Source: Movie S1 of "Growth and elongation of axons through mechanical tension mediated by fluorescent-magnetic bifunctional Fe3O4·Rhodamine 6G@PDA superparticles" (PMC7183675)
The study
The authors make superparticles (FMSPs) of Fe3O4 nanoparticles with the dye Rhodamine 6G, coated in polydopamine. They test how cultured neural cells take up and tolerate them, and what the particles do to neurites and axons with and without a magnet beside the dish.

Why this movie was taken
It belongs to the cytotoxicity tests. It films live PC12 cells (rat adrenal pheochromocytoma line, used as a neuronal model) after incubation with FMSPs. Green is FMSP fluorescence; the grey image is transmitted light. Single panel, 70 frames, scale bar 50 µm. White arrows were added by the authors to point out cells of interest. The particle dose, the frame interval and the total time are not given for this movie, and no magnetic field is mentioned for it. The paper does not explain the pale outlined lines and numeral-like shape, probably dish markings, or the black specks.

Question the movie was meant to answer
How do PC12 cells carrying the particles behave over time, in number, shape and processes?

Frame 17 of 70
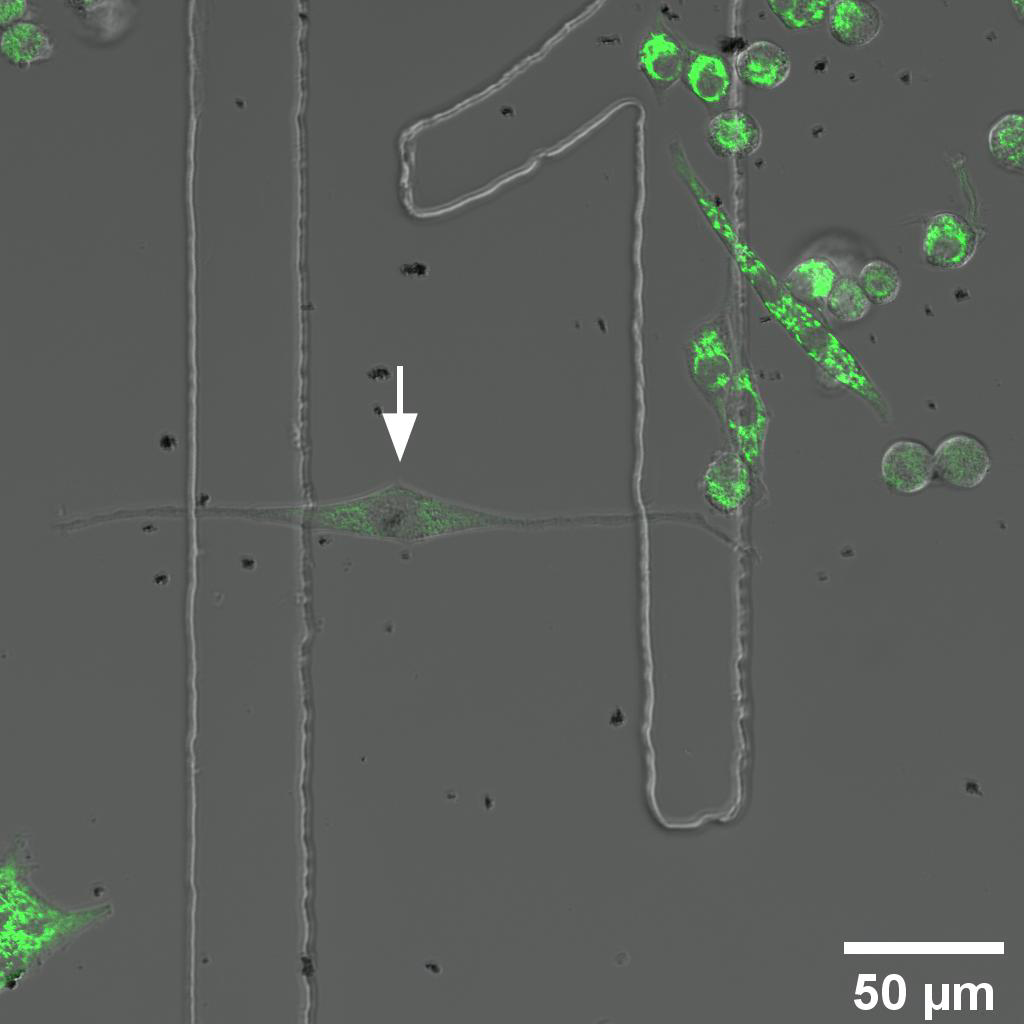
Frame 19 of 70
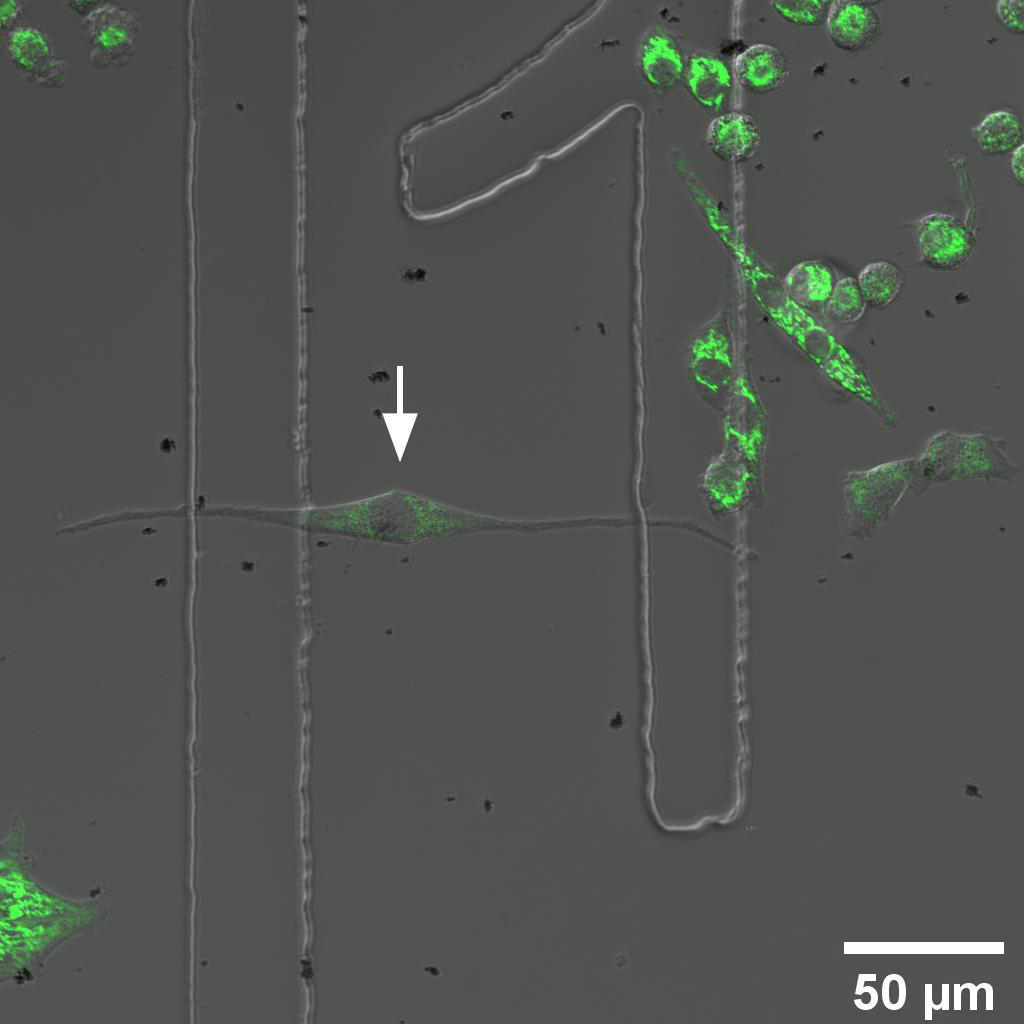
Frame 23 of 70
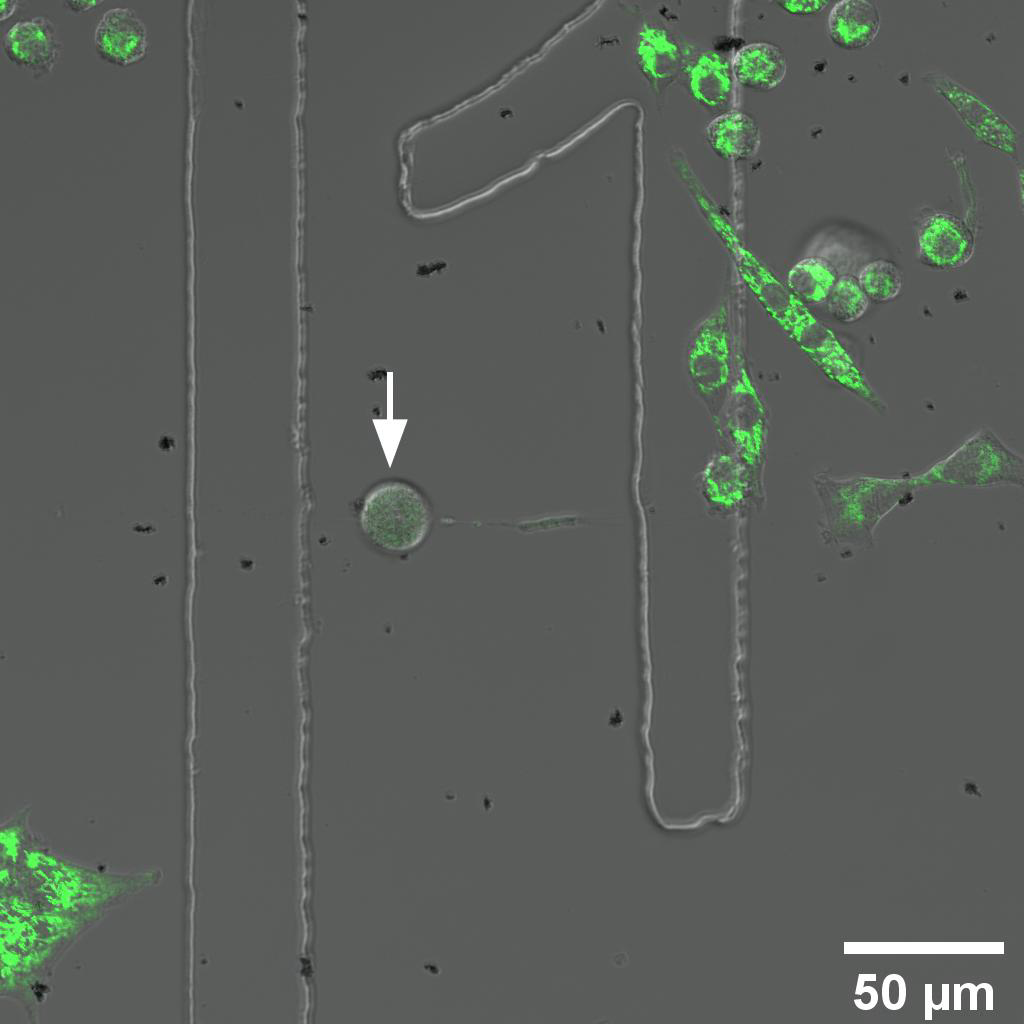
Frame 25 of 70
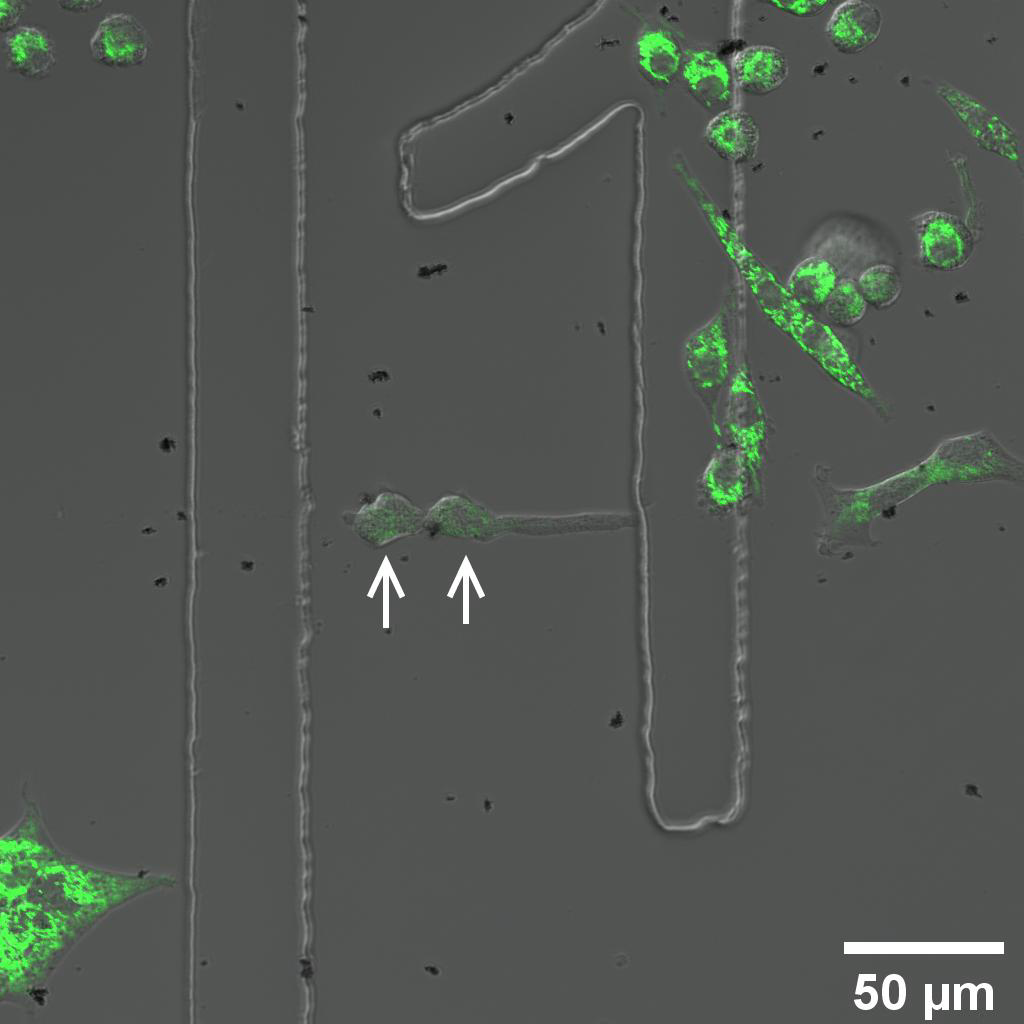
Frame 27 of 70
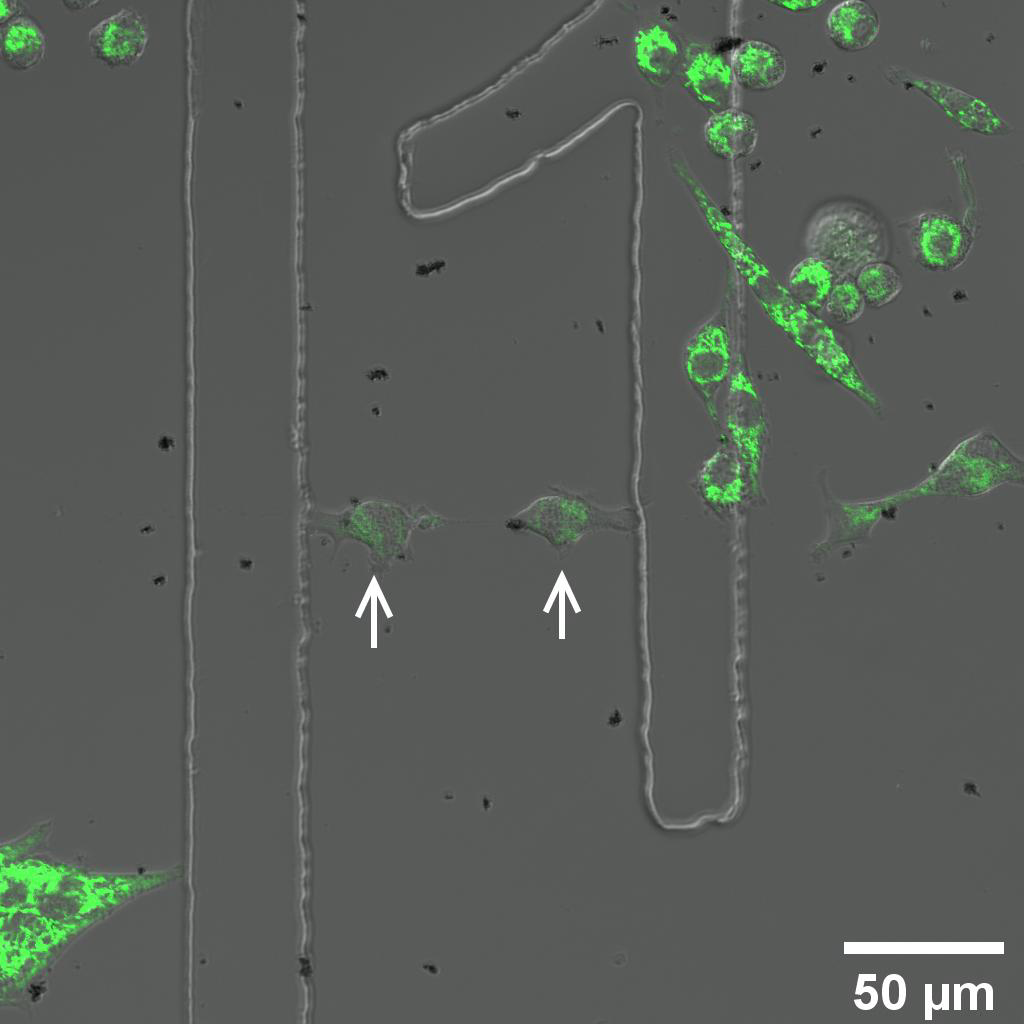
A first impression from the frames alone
A division appears to reverse: a nucleus passes back through the reopened bridge and one binucleate cell results. Seen: the cell rounds, pinches into two spheres by frame 17, and both daughters flatten by frame 19. The neck then widens (frames 22-25), the FMSP-free oval of the inner daughter moves through it, and by frame 27 one soma seems to hold two ovals while the inner sheet is left as an anucleate forked process. The pair then behaves as one cell that rounds and regrows a process. Known: cytokinesis can regress when the bridge is not stabilised, giving tetraploid cells. Inference: abscission failed after apparently complete furrowing and respreading. A black aggregate lay near the bridge, but the arrowed pair separated with an aggregate at its own cleavage site, so a particle cause is only a guess. A viability assay would miss this outcome.

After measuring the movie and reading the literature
A nearly finished cell division runs backwards
In a particle-fed PC12 culture, one of five divisions followed in this movie came undone: the two daughters had already spread out, then the neck between them widened, one nucleus and most of the particle signal slid back, and what looks like a single cell, probably with two nuclei, was left.

Limits first: one event, no membrane, nuclear or midbody label, and no particle-free PC12 movie. It is 1 of 5 divisions followed for at least about 12 frames in this movie and none of 4 followed in Movie S4.

A PC12 cell at the right of the field rounds up, shows a metaphase-like plate (frame 15), elongates (16) and becomes two touching spheres (17). Both daughters respread by frames 18-20, each with its own particle-free oval, taken as the nucleus, joined by a neck of about 2 µm. Normally that neck is cut.

Here it reopens. Green signal enters the neck from frame 22, the neck widens to 3.9 and then 7.5 µm (frames 24-25), and the inner oval moves about 27 µm through it. At frames 26-27 two ovals lie inside one outline. The inner side's share of green falls from 0.53 to 0.15; in the arrowed pair, measured the same way, the share stays near one half until the last frame measured (0.36) and the gap is almost empty of green. The inner daughter's remnant, a forked process without a visible nucleus, is withdrawn by frame 39. Drift beside it is about 1 µm.

The best reading is late cytokinesis regression. Seen: contents of one daughter move into the other's outline. Inferred: the membranes are one and the cell stays binucleate. The rival, a separate daughter crawling over its sister, would also give the moving nucleus and falling share, and fits the undoubled soma area. It fits less well with the smooth common edges and the early flow into the neck. In Movie S4, sisters that came back into contact kept a visible border; none is seen here. After frame 28 the nuclei cannot be counted securely, total green rises over time, and the cell is partly off-frame until about 55.

Cause is untested. A black aggregate lies in this furrow, but one lay at the arrowed pair's furrow, which separated.

The paper cites the movie for active proliferation and does not report this. Its Fig. 5d shows, uncommented, a particle-loaded outline that seems to hold two nuclei, which does not show origin. The event type is established: fibres in the bridge cause the same late regression (PMC4891019), other endocytosed particles give binucleate cells without loss of viability (PMC5127043), and hepatocytes do it unprovoked (PMC11090133). What is new is one PC12 example with these particles. It justifies counting binucleate cells with and without particles, no more.

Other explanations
(1) A separate inner daughter crawls over or under its sister with a trailing process. For: a projection image; undoubled soma area; the moving nucleus and the falling green share fit equally well. Against: continuous bright edges on both sides at f24-25, no internal border (touching sisters in Movie S4 show one, though side by side rather than overlapping), outer green enters the neck first, the pair retracts as one. About 0.15. (2) Abscission, then fusion of sisters: no break seen at f20-23 (neck about 2 µm), but a cut within the neck would be below this resolution. About 0.04. (3) Drift, focus or splice artefact: static specks, stepwise over several frames. Under 0.01. Spontaneous versus particle-induced regression: cannot be separated with no unloaded control.

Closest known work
Nearest: PMC4891019 (opened): chrysotile fibres in the intercellular bridge; about 20% of RPE-1 and LC-HK2 mitoses regress after 4-16 h, some after the bridge seemed resolved and daughters approached and fused. Same event; differs in particle and cell line, and has rates and markers. PMC5127043 (opened): endocytosed 30 nm polystyrene, 9.97% binucleate macrophages against 0.83%, viability unchanged, movie of failed cytokinesis. PMC10464468 (opened): silica particles, furrow rebound and fusion of daughters. PMC4910772 (opened): long carbon nanotubes impede the furrow; short ones do not. PMC11090133 (opened): hepatocytes regress late with no particles. PMC5438690 (opened): spheroid daughters rejoin into one round cell. PMC3510051 (opened): fly neurons fail cytokinesis and move a nucleus outward into the axon. Left as new: one PC12 example with Fe3O4/polydopamine particles, with the nucleus seen crossing after respreading; no such case appeared in my searches.

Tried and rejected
Phase-correlation drift failed after f23 because arrows changed the template; speck centroid used instead. Doubled soma area as a sign of fusion: not met. Final nuclear count: unresolved. Conserved total green: rejected, since it rises. Aggregate in the furrow as sufficient cause: rejected, the arrowed pair had one and separated. Regression elsewhere: none in 4 other followed divisions here or in 4 in Movie S4; a Movie S4 pair that seemed to rejoin at coarse scale kept its border on zooming in.

